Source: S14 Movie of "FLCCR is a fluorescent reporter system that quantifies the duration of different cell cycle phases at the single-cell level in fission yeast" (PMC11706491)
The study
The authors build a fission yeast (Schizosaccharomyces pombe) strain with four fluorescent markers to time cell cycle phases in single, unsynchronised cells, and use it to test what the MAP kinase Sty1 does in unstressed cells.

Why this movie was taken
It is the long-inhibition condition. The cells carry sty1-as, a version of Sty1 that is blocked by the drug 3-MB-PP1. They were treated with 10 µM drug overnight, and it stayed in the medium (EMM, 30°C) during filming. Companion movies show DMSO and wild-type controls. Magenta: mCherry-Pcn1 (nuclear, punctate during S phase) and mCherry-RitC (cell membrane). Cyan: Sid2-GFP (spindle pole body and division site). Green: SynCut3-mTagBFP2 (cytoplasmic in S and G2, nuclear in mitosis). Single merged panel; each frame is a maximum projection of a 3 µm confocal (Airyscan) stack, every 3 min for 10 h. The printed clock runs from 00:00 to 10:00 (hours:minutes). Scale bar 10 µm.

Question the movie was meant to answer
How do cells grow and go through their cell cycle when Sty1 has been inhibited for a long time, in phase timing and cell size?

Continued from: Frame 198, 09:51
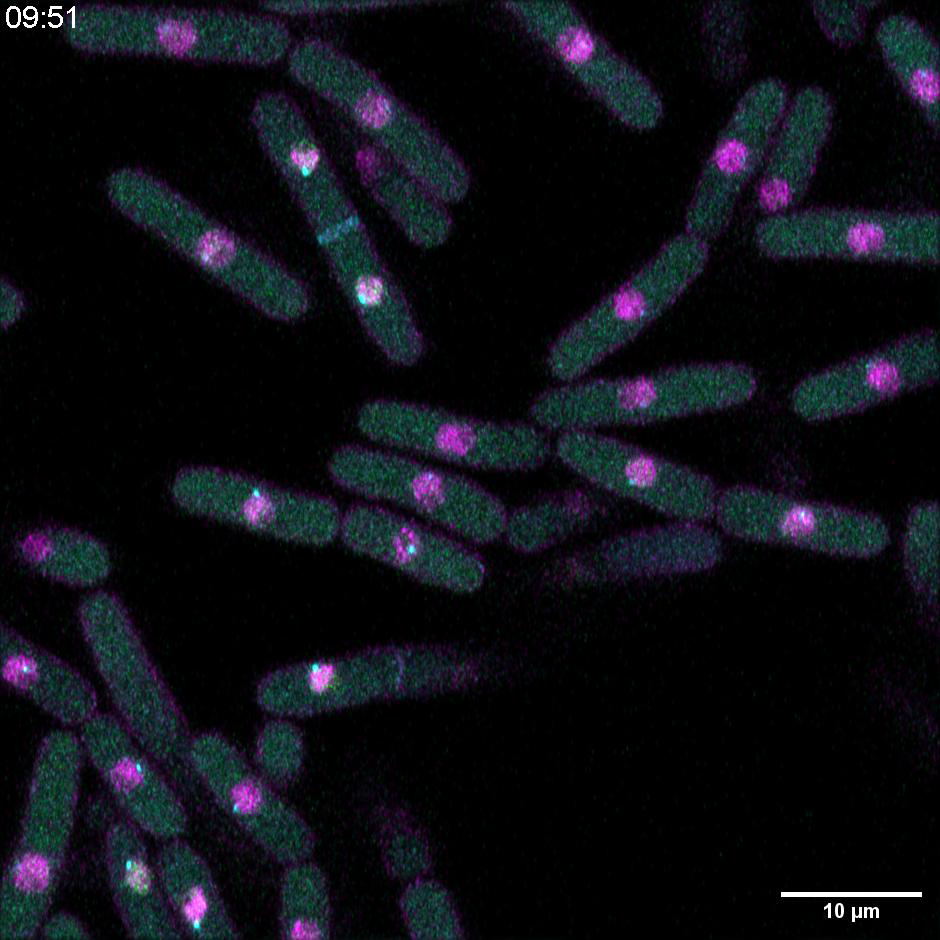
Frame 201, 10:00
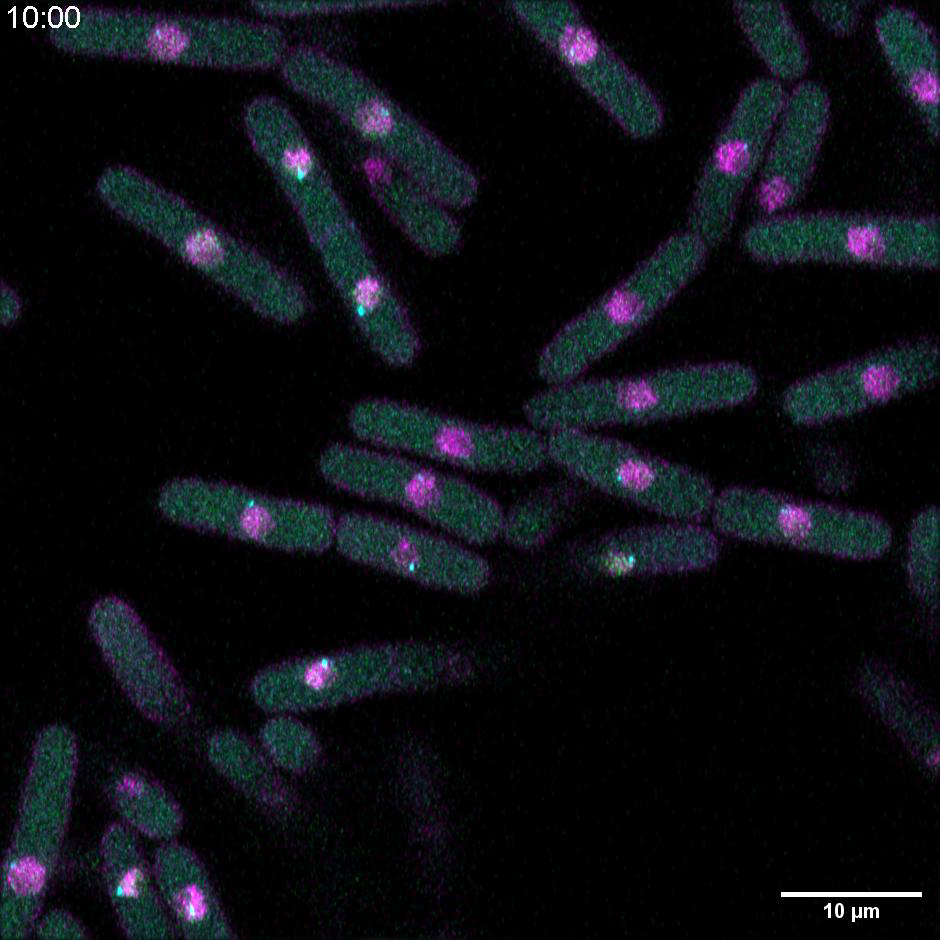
The last dividers are finishing mitotic exit on the usual schedule, with separation still pending as the movie ends. In the upper cell, Sid2 fades from the division site by 09:57 and remains at the poles at 10:00. SynCut3 is mostly cytoplasmic and patchy Pcn1 suggests replication. It remains near 22 µm and undivided, only 24 minutes after its nuclei parted.

The tilted cell below the centre is indeed in mitosis: its nucleus tipped into view full of SynCut3 between two Sid2-marked poles. A lower-left cell also has weakened cytoplasmic SynCut3, a possible further entry, but its nucleus is hidden.

In the recently separated left-hand daughter, clear Pcn1 foci largely fade by 09:57, so S phase probably ends about 10 minutes after separation.

Across ten hours, Sty1-inhibited cells cycle repeatedly, usually dividing at 19–22 µm after an interphase that fills most of a roughly three-hour cycle and is probably mainly G2, followed by brief mitosis and septation. The clear departure is large size at commitment; whether G2 is longer than normal, and whether Sty1 is the cause, requires the companion controls.

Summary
Fission yeast cells grow at their tips and enter mitosis when Cdk1 is activated, normally near a threshold size. With Sty1 blocked overnight, these cells kept cycling for ten hours, but usually committed only when long. Four cells at 00:00 filled much of the field by 10:00.

The two interphase cells of 00:00 grew from 14–15 to about 21–24 µm before parting their nuclei at 01:57 and 02:15. Their descendants and cousins repeated the pattern in waves near 03:00–05:30, 06:00–06:30, 07:45–08:06 and 08:45–09:36. In each, cytoplasmic SynCut3 persisted through long growth, then moved into the nucleus, usually parting daughter nuclei within 15–20 minutes. Sid2 reached the division site some 6–12 minutes later, SynCut3 left the nuclei, RitC marked the new membrane, and cells separated about 33–45 minutes after nuclear separation. Pcn1 foci were usually clearest about 30–45 minutes after nuclear separation and faded soon after the daughters split, suggesting S phase ended there. Measurable cells barely lengthened during mitosis while interphase neighbours grew.

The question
On size, the answer is clear. Long-inhibited cells had a median length of 21 µm in late mitosis and septation (17 measurable divisions, middle half 20–22 µm). The same measurement gives about 16 µm for sty1-as cells kept overnight in DMSO (31 divisions) and about 17 µm for wild-type cells kept overnight in drug (23), so the extra length needs both the sensitive kinase and the drug. This agrees with the longer dividing length reported for cells lacking Sty1 (PMC6946801).

On timing, the movie answers partly. Cycles between nuclear separations ran about 2.5–3.75 hours, most near three, against roughly 2–3.25 hours in the sty1-as DMSO control, so any lengthening is modest and the ranges overlap. A followed control pair took a similar time to part nuclei after import (about 18 minutes), to place Sid2 and to separate (39 minutes), so late mitosis and septation look unchanged. Most of the cycle is interphase growth, probably G2, but this movie does not show how much longer G2 is. Larger birth size (11–14 µm) carries much of the extra length from one cycle to the next. Key frames are 00:00, 01:15 and 02:30 (growth, then late entry), 04:27 and 05:00 (repetition), 08:00–08:39 (several synchronous divisions), and 09:57 (fading Pcn1 foci). Few cells, tilt and 3-minute sampling limit precision.

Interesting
Sisters from the first division entered mitosis about 35 minutes apart, yet both near 21 µm; other sisters differed by only 12–18 minutes. Size control may persist with its threshold raised. Confidence is low to moderate. Plotting birth length against added length in many flat cells, with and without drug, would test this.

Division length held steady: the median was about 21 µm both before 05:00 and after 07:30, despite single cells from 18–19 to 24 µm. The DMSO control, which became more crowded, shortened from about 17 to 15.5 µm. Inhibition therefore probably lasted throughout, and crowding may shorten only the controls. Confidence is low with seven divisions in each part here. Comparing division length with local cell density in both conditions would test this.

Sid2 repeatedly reached the division site while SynCut3 was still nuclear (for example 03:30, 05:18 and 08:06), and the DMSO control shows the same order, so it is not an effect of Sty1 inhibition. Septation signalling may begin before Cdk1 activity fully falls, or SynCut3 export may lag. The order is well supported; its meaning is uncertain. Imaging a direct Cdk1 activity sensor with Sid2 every 30 seconds could resolve it.

